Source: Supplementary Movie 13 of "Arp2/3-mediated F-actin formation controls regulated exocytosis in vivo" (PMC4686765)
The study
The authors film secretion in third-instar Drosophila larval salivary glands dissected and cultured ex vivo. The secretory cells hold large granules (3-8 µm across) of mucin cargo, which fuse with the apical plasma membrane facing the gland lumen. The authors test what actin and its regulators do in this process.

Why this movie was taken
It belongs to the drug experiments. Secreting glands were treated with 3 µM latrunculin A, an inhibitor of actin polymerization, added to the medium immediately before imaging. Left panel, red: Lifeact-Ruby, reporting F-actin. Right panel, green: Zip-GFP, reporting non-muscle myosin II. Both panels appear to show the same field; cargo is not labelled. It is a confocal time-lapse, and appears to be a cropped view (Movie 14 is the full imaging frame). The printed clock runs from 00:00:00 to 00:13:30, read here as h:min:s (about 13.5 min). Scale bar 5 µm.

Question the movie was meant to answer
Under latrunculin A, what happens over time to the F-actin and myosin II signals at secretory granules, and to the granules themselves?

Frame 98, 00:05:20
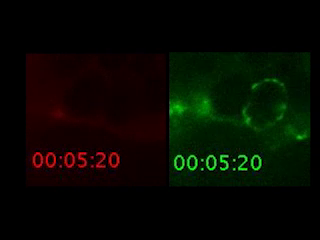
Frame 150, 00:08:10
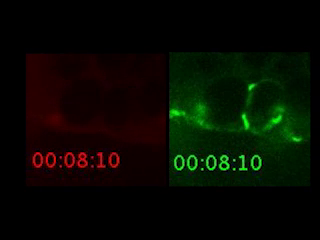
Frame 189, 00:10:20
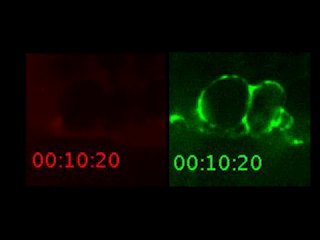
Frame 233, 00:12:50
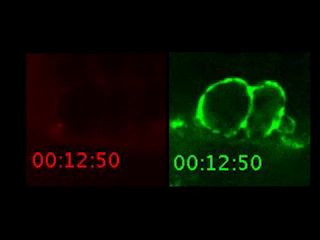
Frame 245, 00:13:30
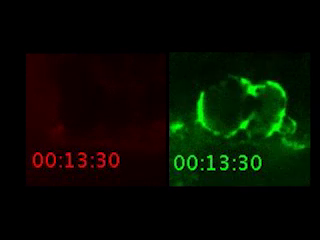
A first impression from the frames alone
Myosin II rises at several separate granule membranes within the same one to two minutes. Seen: between about 8:20 and 10:20 the diffuse clump beside the second granule sharpens into a crescent. A separate arc appears on that granule's cytoplasmic side, the first granule's faded cytoplasmic arc brightens again, and a small myosin-lined loop appears on the first granule's far flank. The bright bar on the shared wall and the streak at the cell's apical edge stay in place and in focus, so a focus jump alone fits poorly. Inference: granules are normally coated one at a time after each fuses. Near-simultaneous gain at existing and new membranes suggests a shared trigger, such as a cell-wide Rho1 or calcium pulse, a signal passed between touching granules, or a new fusion that restarts signalling in a connected compartment. The notes treat these as separate events.

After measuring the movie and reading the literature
Touching granules gain myosin within two minutes
In one pair of touching secretory granules with actin assembly blocked, myosin rises on both granules and on a small loop beside them within about 80 to 100 seconds, one granule gaining it for the second time, but the movies cannot tell whether one signal drives this or separate events happen to overlap.

What cannot be tested comes first: Movie 13 has no cargo, fusion-pore, Rho1 or calcium marker, one optical plane and one touching pair. No shared cause can be shown or excluded.

The observation itself is real in that 1 of 1 pair. Under latrunculin, Zip-GFP starts to rise on the small loop at 8:20, on the middle of the shared wall and the left crescent of granule 2 at 8:30, on the cap of granule 2 at 9:20 and on its upper-left rim by 9:40. The cap of granule 1, which had peaked at 6:00 and faded, turned upward between 8:00 and 9:00; its formal onset of 9:10 is biased late because it was still falling in the baseline. The spread is therefore 80 to about 100 s. The right apical streak stays flat, the lower wall bar falls and the surrounding texture is stable, so neither display gain nor a general focus jump explains it. Local tilt remains possible.

On granule 2 the coat appears at the wall and flank before the cytoplasmic cap, as expected for a coat spreading over a newly fused granule. Granule 1 is coated for the second time. In the independent cytochalasin movie 1 of 3 granules also re-coats, apparently after merging with others, by eye 2 of 2 times. That favours new fusion, rather than a free-running cycle, as a trigger for re-coating. The three granules peak at different times, but each small neighbour's rise overlaps a rise of the big granule, so this movie neither repeats nor refutes synchrony.

The full field is equally mixed. A modest excess of rising places occurs near 8:10 (28% of tiles outside the pair), and a big granule far to the left has its steepest rim rise at 8:00. Against a wide pulse, falling places are also frequent, another granule loses its coat, and most objects rise fastest at other times. The excess was not tested statistically.

I put overlapping separate programmes at about 40%, local coupling or new fusion at 35%, a wider pulse at 15%, and artefact at 10%.

The paper prints this event in Fig. 3c and the cytochalasin re-coating in Supplementary Fig. 5b, but comments on absent actin and compound fusion. The nearest paper I opened, PMC10501449, describes parallel Rho1 control of actin and myosin and repeated cycles on unreleased vesicles; a 2018 paper on actin feedback on Rho, not opened, may come closer. What is left as new is small: the staggered joint rise on one touching pair.

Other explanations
(1) Local coupling or new fusion within the pair (about 35%): membrane mixing, fusion of the loop with granule 1, or a contact signal. For: loop and middle wall are the earliest clear onsets, caps of the two granules are within about 10-20 s (near time resolution), wall opens at about 13:20, re-coating after apparent mergers in Movie 15. Against: wall is continuous in this plane until about 13:00; no pore seen. Needed: pore or membrane marker in 3D; not available. (2) Wider Rho1, calcium or drug-stage pulse (about 15%). For: in Movie 14, 28% of active tiles outside the pair rise near 8:10 against roughly 9-20% in the surrounding minutes, and the left big granule's upper rim has its steepest rise at 8:00. Against: tiles are not independent and the peak was not tested; falling tiles are also at 13%; an upper-left granule loses its coat at 7:30-8:20; most measured objects are steepest at other times. Cell borders are not marked, so 'same cell' is unknown. Needed: Rho1 and calcium reporters; not available. (3) Local tilt, out-of-plane rims, focus (about 8%): global focus shift not supported, local movement in a single plane not excluded, especially for loop and clump. (4) Display gain or bleaching (about 2%): segments move in opposite directions.

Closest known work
Nearest opened: PMC10501449 (passages): active Rho1 on fused vesicles drives Dia and ROCK/myosin in parallel; kiss-and-run vesicles go through multiple cycles of fusion and detachment with or without actomyosin; compound exocytosis after BAR-protein knockdown. Same: repeated activity on unreleased vesicles. Differs: in the passages read, no actin-depolymerising drug with myosin timing and no comparison of neighbours. PMC4686765 (source, opened): prints the event, does not analyse it. PMC10038153 (passages): Rho1 about 5 s and Zip about 22 s after Lifeact on single normal granules. PMC7348895 (review passages): membrane mixing supplies PIP2 and Rho signals. NOT opened: Segal et al. 2018, PMC5940311, 'Feedback inhibition of actin on Rho...', cited; by title the most relevant and may already cover re-coating. Left as new, at most: the staggered joint rise on one touching pair.

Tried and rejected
Display gain: rejected by flat streak and falling lower bar. Global focus jump: not supported; a drop in basal texture in Movie 14 was confined to the box containing an upper-left merger, while the right basal box stayed at 0.99. Granule area from red darkness: leaked across granules, not used. Fixed-centre angular kymograph: rough order only. My own first claims that each granule runs a repeating cycle, and that Movie 15 neighbours are cleanly out of step, were withdrawn: 1 of 3 granules re-coats and rises overlap. Literature searches gave no direct match.

